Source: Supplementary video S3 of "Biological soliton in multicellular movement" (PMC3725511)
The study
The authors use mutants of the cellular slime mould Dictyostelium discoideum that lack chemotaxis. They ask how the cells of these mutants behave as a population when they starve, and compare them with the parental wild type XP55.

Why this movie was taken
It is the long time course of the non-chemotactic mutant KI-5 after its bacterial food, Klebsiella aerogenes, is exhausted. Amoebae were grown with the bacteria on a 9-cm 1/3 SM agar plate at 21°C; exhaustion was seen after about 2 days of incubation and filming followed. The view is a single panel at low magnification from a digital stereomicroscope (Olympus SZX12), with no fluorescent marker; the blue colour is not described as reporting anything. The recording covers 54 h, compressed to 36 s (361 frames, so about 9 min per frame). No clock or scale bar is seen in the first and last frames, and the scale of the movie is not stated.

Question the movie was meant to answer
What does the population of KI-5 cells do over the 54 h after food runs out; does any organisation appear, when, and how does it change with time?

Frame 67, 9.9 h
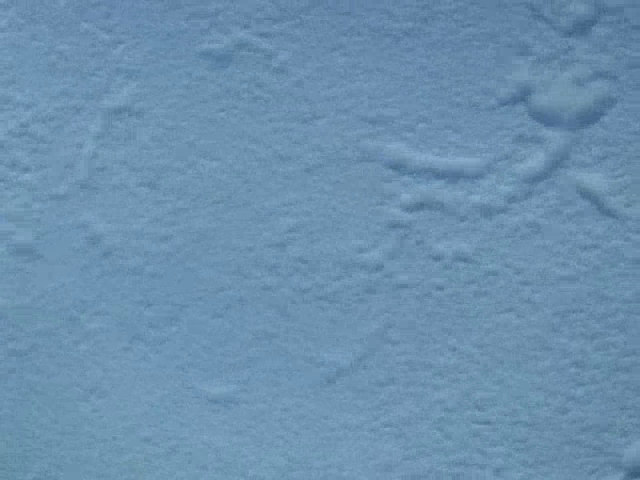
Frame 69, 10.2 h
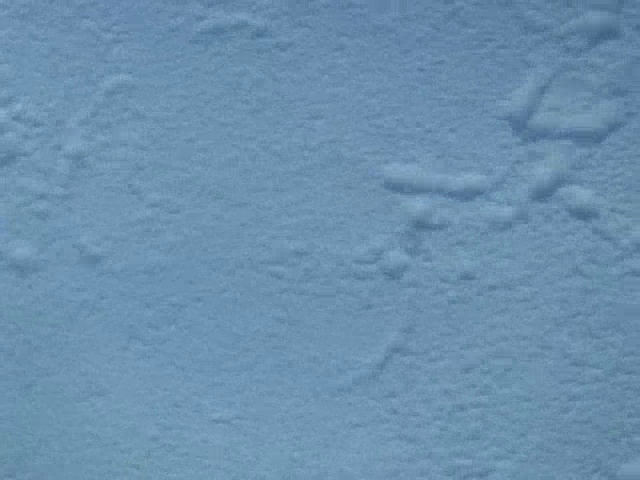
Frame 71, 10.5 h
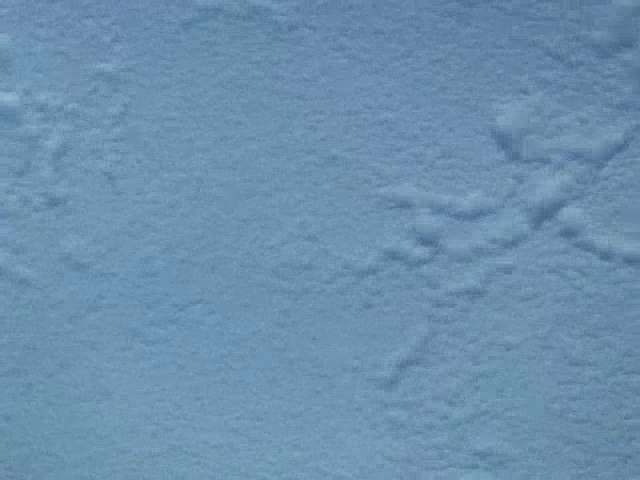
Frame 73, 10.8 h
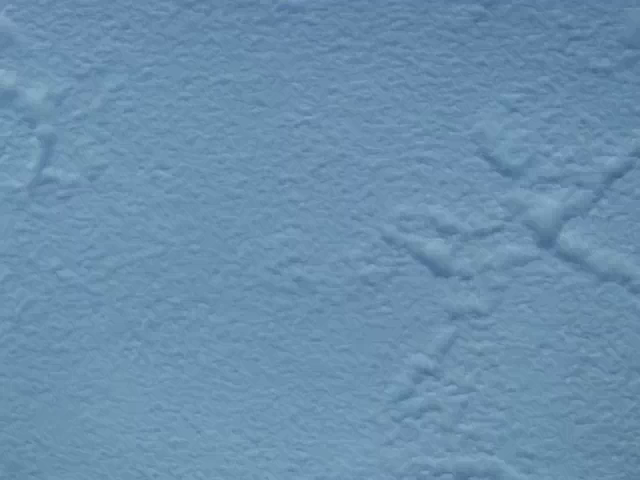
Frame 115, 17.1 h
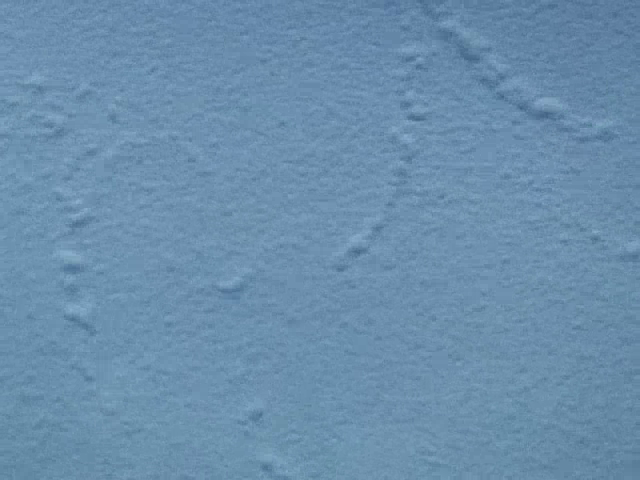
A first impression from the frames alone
Nearly invisible fronts keep their heading across a quiet sheet and grow again. Seen: when relief is lowest at about 15 h, a faint row of clumps that left the left margin at about 11 h is still travelling rightward. It thickens into a beaded front by about 17 h, and part of the ground had been crossed by earlier groups. Inference: directional order survives below the relief threshold, and the sheet restocks fronts. The flat-looking sheet may therefore hold hidden domains of aligned cells, so visible thickness may be a poor measure of organisation.

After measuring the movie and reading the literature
A faint cell front persists, then grows again
While a sheet of starving slime mould cells looks almost flat at about 15 hours, one nearly invisible front keeps travelling in the same direction and then becomes taller and longer again, an event that did not recur among 41 front tracks later in the same movie.

Cell uptake and cell alignment, which the first reader's inference rests on, cannot be tested in this movie because no cell is resolved. The test that could be run for generality came out negative: after frame 120, none of 41 tracks fades and recovers, 2 rise and 19 fall.

KI-5 cells cannot chemotax, yet after food runs out they form travelling fronts. Here the fronts meet in two clusters at about 9-11 h, and the sheet then looks almost flat, with the lowest relief near 15 h. The first reader saw a faint row of clumps cross this lull and become a beaded front again.

That row, front A, is real. Its kymograph line is unbroken and stands above frame-shuffled controls in the faintest interval. On its path in the upper field, relief falls from 2.8 times background in the left cluster to about 1.5, then returns to 2.0-2.4; paths of reversed heading stay below 1.3. It also lengthens downwards after frame 100. Of the other two fronts followed, B strengthens from 1.3 to 2.3 in the opposite direction, but its line back to the right-hand network has a gap at frames 82-86. C does not grow and is near noise later on. So the full sequence is seen in 1 of 3 fronts, and growth in 2 of 3.

Drift is excluded by opposite motions, and a lighting gradient is unlikely since A and B both grow. The simplest explanation is net gain of cells. The paper reports that a front takes up cells ahead, leaves others behind and thins when the ground ahead is cleared, and my crude measure on S11 agrees. This remains an inference. Where A's lower end appears it crosses C's line, so an encounter may contribute.

The idea that the flat sheet holds hidden domains of aligned cells is not shown. What persists is a thin front. In the same strain, cells outside bands were tracked moving in nearly all directions. As control, carA-null cells give no travelling lines with the same analysis, while KI-5 in S2 does.

The paper states constant speed despite size and decline with time; its time-course figure skips from 6 to 18 h and so omits the lull. Later work on this strain describes steady bands and arms that grow when fed. What is left as new is one front that nearly disappears and recovers, a rare case of known behaviour. Sparse labelling of cells ahead of and inside a faint front would show whether it recruits.

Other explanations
1. Unrelated clumps joined by eye, or compression artefact. Against, for A: shuffled, off-path and reversed controls. For: relief jumps every 12 frames with the compression cycle, so faint amplitudes are approximate; B's early part and C's late part are near noise. 3% for A; about 25% that B's early part is not one front.
2. Change of visibility only (focus, oblique light, front angle). Against: background-normalised; A and B grow in opposite directions while C does not. Angle effects not fully removed. 12%.
3. Merging of small clumps or meeting faint oncoming fronts. A's lower part (y160-300, from f102) appears where C's line crosses, x about 290-310 near f107. 20% as main cause, and more likely for that lower part.
4. Hidden domains of aligned cells in the flat sheet. Not testable at this magnification; in the same strain cells outside bands move almost uniformly in all directions. 10%.
5. Stage drift. Against: simultaneous opposite motions. Under 1%.

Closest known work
Nearest: PMC3725511 (source; opened): same fronts, constant speed, cell turnover, thinning without supply. Left as new: one front that thins to near background and thickens again on the same path.
PMC7213982, Hayakawa 2020 (opened at passages): same KI strain; bands keep heading, are assembled in front and disassembled behind, order rises with width, cells outside move randomly. It studies well-separated steady bands, not fading and recovery; its random outside directions count against hidden domains.
PMC13710842, Hayakawa 2026 (opened at passages): KI bands in a disordered gas, constant speed, arms that keep growing when fed by a cell source. Same idea of growth by supply; different geometry and no lull.

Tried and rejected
Regrowth as a general habit: rejected, 0 of 41 later tracks. An earlier reading that three later tracks strengthened is weakened: they begin at or near the field edge, none shows a preceding fade, and in the census only 2 of 41 tracks count as rising. B as a continuous line from the network: not supported, gap at f82-86. Speed linked to size: faintest class 7.5 and stronger 8.5 px/frame (Spearman 0.31, 215 non-independent windows), but single tracks disagree (A y0-80 7.2 to 10.3 at the search limit, A y80-160 8.0 to 8.6, B 7.8 to 10.2, C 8.2 to 8.2, late front 8.4 to 7.6), so not claimed. Texture cross-correlation printed nothing. The census uses fixed thresholds and some 'flat' tracks also fade. Searches on active-matter bands found nothing closer; open papers only.

